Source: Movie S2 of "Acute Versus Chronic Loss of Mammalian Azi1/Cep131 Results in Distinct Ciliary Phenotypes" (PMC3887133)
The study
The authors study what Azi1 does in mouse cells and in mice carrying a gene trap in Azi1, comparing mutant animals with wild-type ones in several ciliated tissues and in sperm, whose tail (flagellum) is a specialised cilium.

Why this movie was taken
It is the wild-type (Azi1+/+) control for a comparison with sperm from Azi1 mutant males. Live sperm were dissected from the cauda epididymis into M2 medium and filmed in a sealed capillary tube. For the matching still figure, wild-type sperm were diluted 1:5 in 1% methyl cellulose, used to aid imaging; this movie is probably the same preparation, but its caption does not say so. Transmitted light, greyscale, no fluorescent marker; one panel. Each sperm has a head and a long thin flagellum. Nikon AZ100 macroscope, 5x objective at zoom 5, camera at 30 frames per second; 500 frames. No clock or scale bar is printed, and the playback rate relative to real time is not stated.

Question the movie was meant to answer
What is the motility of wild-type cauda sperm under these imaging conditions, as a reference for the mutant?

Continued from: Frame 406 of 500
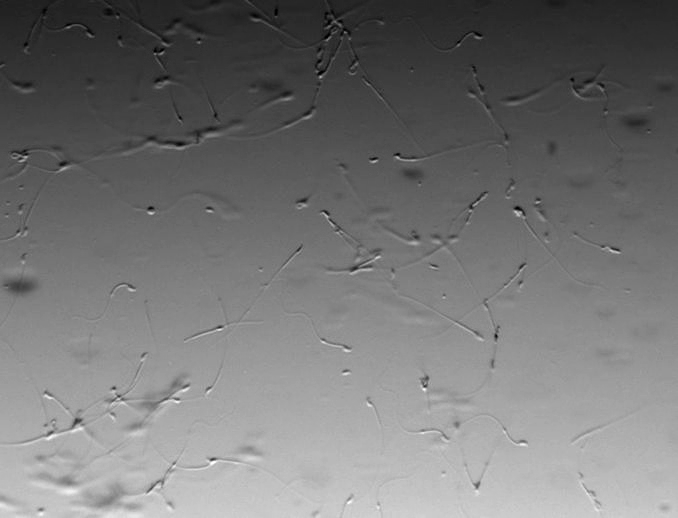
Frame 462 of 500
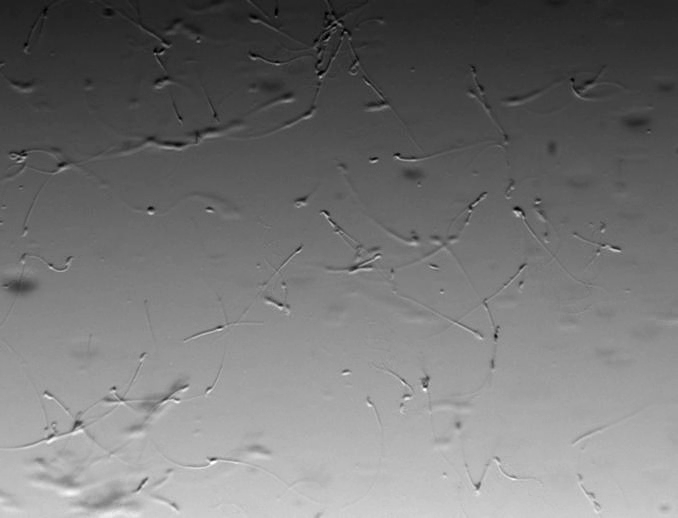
The motile sperm hold steady thrust while individual cells steer in opposite senses. At lower right, one swims rightward at frame 406, turns upward by 425 and heads left by 443, roughly a half-circle over a little more than two body lengths. Its turn is well under way in open fluid before it meets another sperm near 434, so a lasting beat asymmetry is likelier than collision. The sperm that left the lower-left tangle meanwhile curves the other way, from upward through rightward to downward. Opposite, smooth arcs at the same time argue against flow in the capillary as the cause; surfaces or each cell's orientation could still set the sense.

The sperm met at 434 bends its course upward but keeps about 0.6 body length per ten frames before, during and after crossing, near 210 µm/s under the earlier assumptions. Brief overlap therefore costs little thrust, and the immobile cells beside the crossing stay put. Both crossing cells carry the probable droplet and still swim well.

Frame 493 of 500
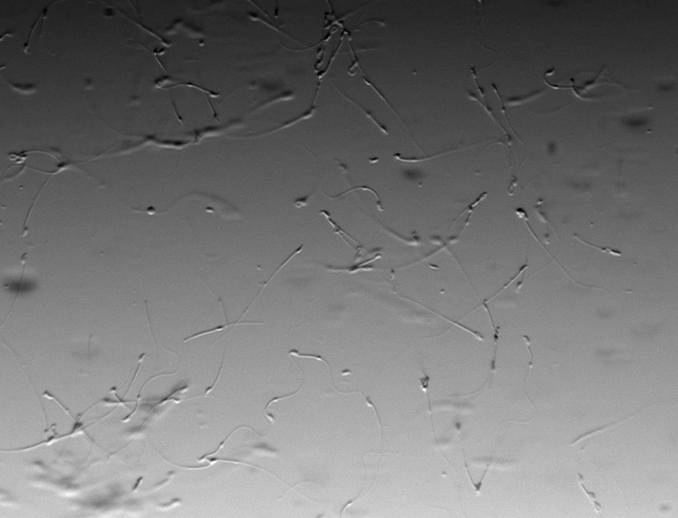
The motile sperm are still swimming vigorously near the end of the movie, and turning remains sustained. A sperm that came in from the left edge beside a fixed head swims rightward, curves through downward to leftward and enters the lower-left tangle by frame 493, more than half a circle at about 210 µm/s under the earlier assumptions. A turn this long, mostly through open fluid, fits a small, lasting asymmetry in dynein-driven bending, although a nearby wall could contribute.

Brief side-by-side swimming does not bind cells. Two sperm below the centre, the ends of the two opposite arcs seen before, run nearly parallel until about frame 469, then separate by 477 as a third crosses leftward. One arcs right and upward while the other continues down. Hydrodynamic interaction therefore seems likelier than adhesion for this pair.

Two others travel downward in tandem. The follower first looks tightly folded and dark, then straightens by 475, probably as it turns into the focal plane. The leader covers about half a body length per ten frames, then reaches a fixed cell. Another swimmer passes a fixed head and bears left without shifting it. The control thus shows sustained progressive motility alongside a persistent immobile fraction.

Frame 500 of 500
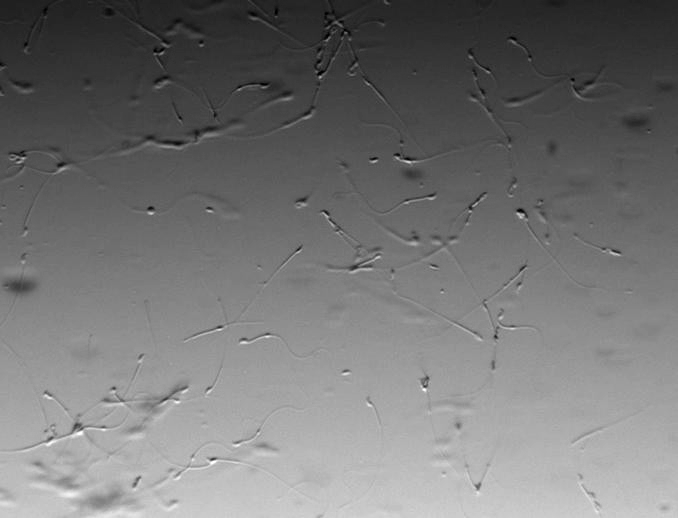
The motile sperm beat to the last frame. The cell trailing the leader toward the fixed cell hooks its front tail at frames 495, 497 and 499 and straightens it at 494, 496, 498 and 500, so one cycle takes about two frames, near 15 Hz if playback is real time. The swimmer heading left below the centre also reverses its front tail within a frame or two; its similar shapes at 494 and 498 span more than one beat. Dynein activity therefore probably changes sides roughly once per frame, at the limit of what this frame rate can follow, and a faster beat could still be aliased.

The left-heading cell covers about 0.4 body length in seven frames, as before. The leader covers only about 0.25 while sliding past the fixed cell, its tail still alternating, so its follower closes in; contact or drag probably costs it speed rather than any failure of its beat. Vigorous swimming thus lasts to the final frame, alongside the immobile cells.

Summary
Wild-type cauda sperm swim by alternating dynein-driven sliding across the axoneme, pushing bends against viscous fluid. Progressive swimming was clear by frame 39 and persisted to frame 500, with no loss of pace between early and late frames. Front tails change sides every one or two frames (134 to 144, 183 to 214, 494 to 500), a beat of roughly 10 to 15 Hz if playback is real time. Typical swimmers covered about one body length per 20 frames, a median projected speed near 175 µm/s (middle half about 160 to 195) assuming real time and a 120 µm cell.

Most paths are arcs rather than straight lines, turning both ways, typically with a radius near one body length; examples are half-circles at 302 to 343 and 406 to 443. Contact slowed some temporarily (251 to 271). One motile cell kept a rod-straight midpiece and swam at half pace (about 20 to 113). Many other sperm were immobile and mostly held position, suggesting attachment, though one beside the lower-left tangle slowly shifted its head between frames 1 and 500.

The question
Wild-type cauda sperm show vigorous progressive motility with alternating flagellar bends, mostly curving courses and full-length tails, alongside a substantial immobile fraction. Sustained hyperactivation was not evident. The movie answers the question clearly as a qualitative reference: frames 39 to 59 show progression, 199 to 214 alternating bends, 302 to 343 a long arc, and 493 to 500 persistence.

It answers only partly in numbers. Playback rate and scale are unstated, about two frames per beat leaves the frequency open to aliasing, motion out of the focal plane lowers projected speeds, and cells entering the field bias counts of motile sperm. Methyl cellulose is unconfirmed. No mutant appears, so this movie alone says nothing about what Azi1 does.

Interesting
First, sperm turn smoothly in both senses, often in open fluid. In other mouse sperm, cells that do not roll swim in circles set by waveform asymmetry, clockwise or counterclockwise according to which face of the head is toward the viewer [PMC4354980]. I am moderately confident this applies here, though walls could contribute. High-speed three-dimensional tracking of head orientation would test it.

Second, clear swimmers carry a bump about a quarter of the way down the tail (182, 241, 462). It is probably a retained cytoplasmic droplet near the annulus, compatible with good motility. I am fairly confident, but membrane staining with a mitochondrial marker, and speeds of cells with and without it, would check.

Third, two tails, each with its own bump, share one head-like body and beat nearly in step (123 to 173). They arrive joined, so two sperm stuck by their heads or one two-tailed sperm is likelier than chance fluid coupling; I cannot choose between these. Higher-magnification, high-speed imaging with labelled heads would decide.

